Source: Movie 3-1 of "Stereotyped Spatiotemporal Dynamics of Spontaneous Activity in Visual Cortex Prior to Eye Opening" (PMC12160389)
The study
The authors image spontaneous activity in the visual cortex of young ferrets (postnatal day 23-28, about 4-9 days before eye opening), lightly anaesthetised with isoflurane, in a darkened room facing a black screen. They ask how activity is organised in space and time within single events.

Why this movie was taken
It shows one spontaneous event as an example for the analysis of activity over time within events. Neurons express the fast calcium indicator GCaMP8m (AAV1, hSyn promoter, injected into layer 2/3). Wide-field epifluorescence through a cranial window, 50 Hz (20 ms per frame). Single greyscale panel; the data are deconvolved by subtracting the scaled previous frame, so brightness emphasises new activity rather than lingering calcium signal, then mildly smoothed with a Gaussian low-pass filter. The printed clock runs from -40 to 120 ms; 0 is probably event onset, as stated for another movie in the paper. Scale bar 1 mm. Which animal is shown is not stated.

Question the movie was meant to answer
Where in the field does activity appear during a single event, and how, if at all, does its pattern change from frame to frame?

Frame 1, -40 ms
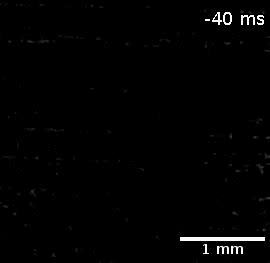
The layer 2/3 neurons across this few-millimetre stretch of ferret visual cortex are quiet, in the pause before a spontaneous event. They carry GCaMP8m: when a neuron spikes, calcium enters through voltage-gated channels, binds the sensor and raises its fluorescence within milliseconds. Because each frame has the scaled previous one subtracted, brightness here reports fresh calcium entry, roughly the spiking of local populations, while lingering calcium is largely removed. Darkness therefore means little new synchronous firing, not absent cells or indicator, and scattered spikes in single neurons could go unseen in wide-field.

The eyes are still days from opening and the room is dark, so patterned vision is not driving these cells. Earlier work in ferrets of this age shows that spontaneous events light up distributed, modular patches with a spacing of about 0.8 mm, and that GABA already inhibits (PMC8654369). The modular pattern does not depend on feedforward input, and local excitation with lateral inhibition within the cortex probably shapes it (PMC11109213); thalamic input may still help trigger events. At 20 ms per frame, the movie can ask whether such patches ignite together, spread from one site, or rearrange within an event.

At -40 ms no patch has formed: only faint, isolated specks and thin streaks appear, too small and line-like for a cortical domain and most likely noise. They give no convincing hint of where activity will start.

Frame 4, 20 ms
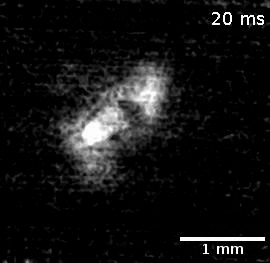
Local groups of layer 2/3 neurons have begun firing together, and the event has an identifiable first site. The cortex is still quiet at -20 ms. At 0 ms one diffuse group starts to fire, with a weak tail of activity reaching toward a site about 0.7 mm away. By 20 ms the neurons at that far end fire hardest, in a compact, elongated group about 0.3 by 0.6 mm, while the first group has also strengthened. The order is clear but the lead is short, and the second site was already faintly active at 0 ms.

Such a steep rise suggests recurrent excitation, with neighbouring pyramidal cells recruiting one another once input, perhaps thalamic, crosses threshold. The 0.8 mm between the two peaks at 20 ms fits the modular patches known at this age. A band of intermediate activity links them, so this could be spread along a strip of cortex as much as two separate ignitions; horizontal axons could bridge the distance in under 20 ms, and shared input arriving with slightly different delays would look similar. Scattered light and neuropil probably widen the halo.

Most of the surrounding cortex stays silent, so this is not a field-wide surge. Darker cortex between the groups may be held down by local inhibition, but it could also be weakly driven or lie under a vessel.

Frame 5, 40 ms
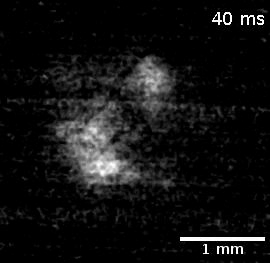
Firing is being redistributed among neighbouring layer 2/3 populations, so the event changes its pattern within 20 ms. Neurons in the dominant group now add much less calcium, though they are not silent, while the weak flank about 0.4 mm away has become the strongest site. That flank was already active at 20 ms, so this looks like graded, delayed recruitment of neighbours rather than a jump into silent cortex.

The second group persists but its strongest firing shifts about 0.2 mm the opposite way, and the band linking the groups fades. One front crossing the field in a single direction therefore fits poorly.

Horizontal excitation with synaptic delays could recruit the flank, while recurrent inhibition, spike adaptation or synaptic depression quiets the early group. Staggered thalamic input could do the same. Because the previous frame is subtracted, over-correction may exaggerate the drop where signal was brightest, but it cannot create the flank's rise.

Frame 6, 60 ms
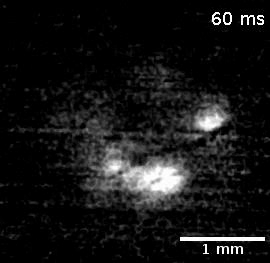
The event is still recruiting new layer 2/3 populations, and by 60 ms its map is largely different, although not every earlier site has fallen quiet. The strongest calcium entry now comes from a large group centred about 0.6 mm from the 40 ms peak, where only weak firing had been present. A small core at the 40 ms peak keeps firing almost as strongly as before, while the cortex around it dims. A compact group about 0.8 mm from the fading second group has also lit up, in cortex that was almost silent.

Both new groups lie on the same side of their predecessors, so activity now has a shared overall direction, which the opposite shifts at 40 ms had not suggested. It remains patchy, with dim cortex between the new groups. Activity is continuous from the old core to the large group, so that one could be a spreading front; the compact one looks more like a jump, though 20 ms sampling could miss a fast front.

Horizontal axons probably conduct fast enough to recruit both, with local recurrence amplifying them; staggered thalamic drive remains possible. Inhibition or adaptation may silence most of the earlier activity.

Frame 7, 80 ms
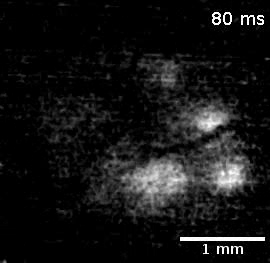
The event recruits a further layer 2/3 population, the third group of this later phase, while the two groups that lit up at 60 ms keep firing in place, more weakly. The new group, in cortex that was nearly silent 20 ms ago, lies about 0.8 mm beyond the large group and 0.7 mm from the compact one, so recruitment continues in the same overall direction. Dimmer cortex separates it from the large group, which suggests another patch igniting more than a continuous front.

Not all new firing follows that direction. At the outer edge of the second group, where activity had dimmed at 60 ms, a small patch fires again, weakly. Neurons there are therefore not all locked out after one burst. The large group's centre barely moves as its calcium entry falls, which weakens my suggestion that it was a spreading front. The core at the 40 ms peak has faded into weak, diffuse activity.

Converging horizontal input from both groups could have pushed the new patch past threshold, as could late thalamic drive. Inhibition or adaptation is probably curbing the older groups, though incomplete subtraction may leave some lingering calcium signal there. The narrow dark strip beside the compact group lies in the same place in other events from this field, so it is probably an overlying vessel, not silent cortex.

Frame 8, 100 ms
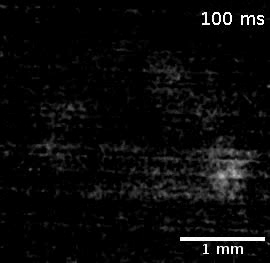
The event is now dying down. Neurons in the compact and large groups, recruited by 60 ms, have almost stopped adding calcium, while the third group, first seen at 80 ms, keeps firing in place but more weakly. No new patch ignites, so the stepwise recruitment has stalled, at least within this field.

The main groups fall quiet roughly in the order they were recruited, each strongly active for only two or three frames, which suggests a short local cycle of excitation followed by shutdown. Recurrent inhibition, spike adaptation or synaptic depression could end each burst; fading thalamic drive is an alternative. Subtraction may exaggerate the difference: the compact and third groups added calcium at a similar rate at 80 ms, but the compact group had already built up signal for a frame longer, so over-subtraction would darken it more. The gap between them is large, which makes it unlikely that subtraction alone explains it.

Faint, streaky signal between the large and third groups may be residual firing, but it is close to noise and does not show a travelling front.

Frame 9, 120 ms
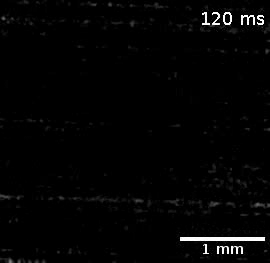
The event has ended: the third group, the last to be recruited, has almost stopped firing, and no new patch follows it. Only faint flecks remain at its site, perhaps a few neurons still spiking. Its burst lasted about two frames, like the earlier groups, which supports a short local cycle of excitation and shutdown. Inhibition, adaptation, synaptic depression or loss of thalamic drive could each end it; the movie cannot separate them. The thin lines crossing the whole field are probably camera noise.

Darkness here means that fresh calcium entry has fallen to near noise; calcium already bound to GCaMP8m probably takes longer to clear, and over-subtraction could hide weak firing.

Within roughly 100 ms, then, this one event activated different patches in sequence, with overlap and an overall direction after 40 ms. Had the frames been summed, the patches would have looked like one simultaneous pattern. Whether other events follow this order cannot be judged from a single example.

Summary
Layer 2/3 neurons in this immature cortex fire in local bursts that recruit and replace one another. GCaMP8m reports calcium entry during spiking, and subtraction of the previous frame emphasises new firing. The cortex was quiet at -40 and -20 ms. At 0 ms one diffuse group began to fire, with a weak tail toward a site 0.7 mm away, which fired hardest at 20 ms. At 40 ms the strongest firing moved to that site's flank. At 60 ms two new groups, large and compact, dominated, each roughly 0.6-0.8 mm from an earlier site. A third lit up at 80 ms, further along in the same direction, while those two weakened. It alone clearly persisted at 100 ms, and by 120 ms the field was nearly silent. Local recurrent excitation and horizontal axons probably ignite each patch; inhibition, adaptation or synaptic depression probably ends it. The modular pattern at this age does not depend on feedforward input (PMC11109213), but staggered thalamic drive could still set this order, and the movie cannot tell these apart.

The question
The movie answers clearly for this event: activity appears in patches within part of the field, starting at one diffuse site, and the active set changes within tens of milliseconds. The largest replacement falls between 40 and 60 ms; 80 and 100 ms show the third group igniting and outlasting the others. Neighbouring patches overlap in time. The path is not one straight sweep: activity first strengthens away from the starting site in one direction, then moves across the field the other way after 40 ms. The manner of spread is only partly answered. Stepwise ignition fits the later groups better than one smooth front, but weaker activity links the first two groups, and a front faster than 20 ms sampling could be missed. The order is not fixed: four other events from the paper, apparently in this same field, start at differing sites. One begins at the compact group's site and reaches the starting site here about 40 ms later, the reverse order.

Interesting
1. Two groups about 0.85 mm apart ignited in the same frame (60 ms), before a patch 0.7-0.85 mm from both. They may share a drive, or be reached by parallel horizontal paths. The timing is clear, the cause uncertain. Faster imaging, with thalamus silenced during ongoing events, would help separate these.

2. Hops of 0.6-0.85 mm over one or two frames imply roughly 15-40 mm/s, slower than the 100-600 mm/s of unmyelinated horizontal axons (PMC8523565). Each patch may need time to integrate input before igniting. My confidence is low, because sampling is coarse and the links are inferred. Stimulating one patch optogenetically and measuring the delay at the next would test it.

3. Shutdown is uneven. A small core at the 40 ms peak still fired almost as strongly at 60 ms while its surroundings dimmed, and the second group's outer edge fired weakly again at 80 ms. Local inhibition may differ within a patch. My confidence is moderate for the observation, low for the cause. Two-photon imaging of excitatory and inhibitory cells across repeated events could test this.

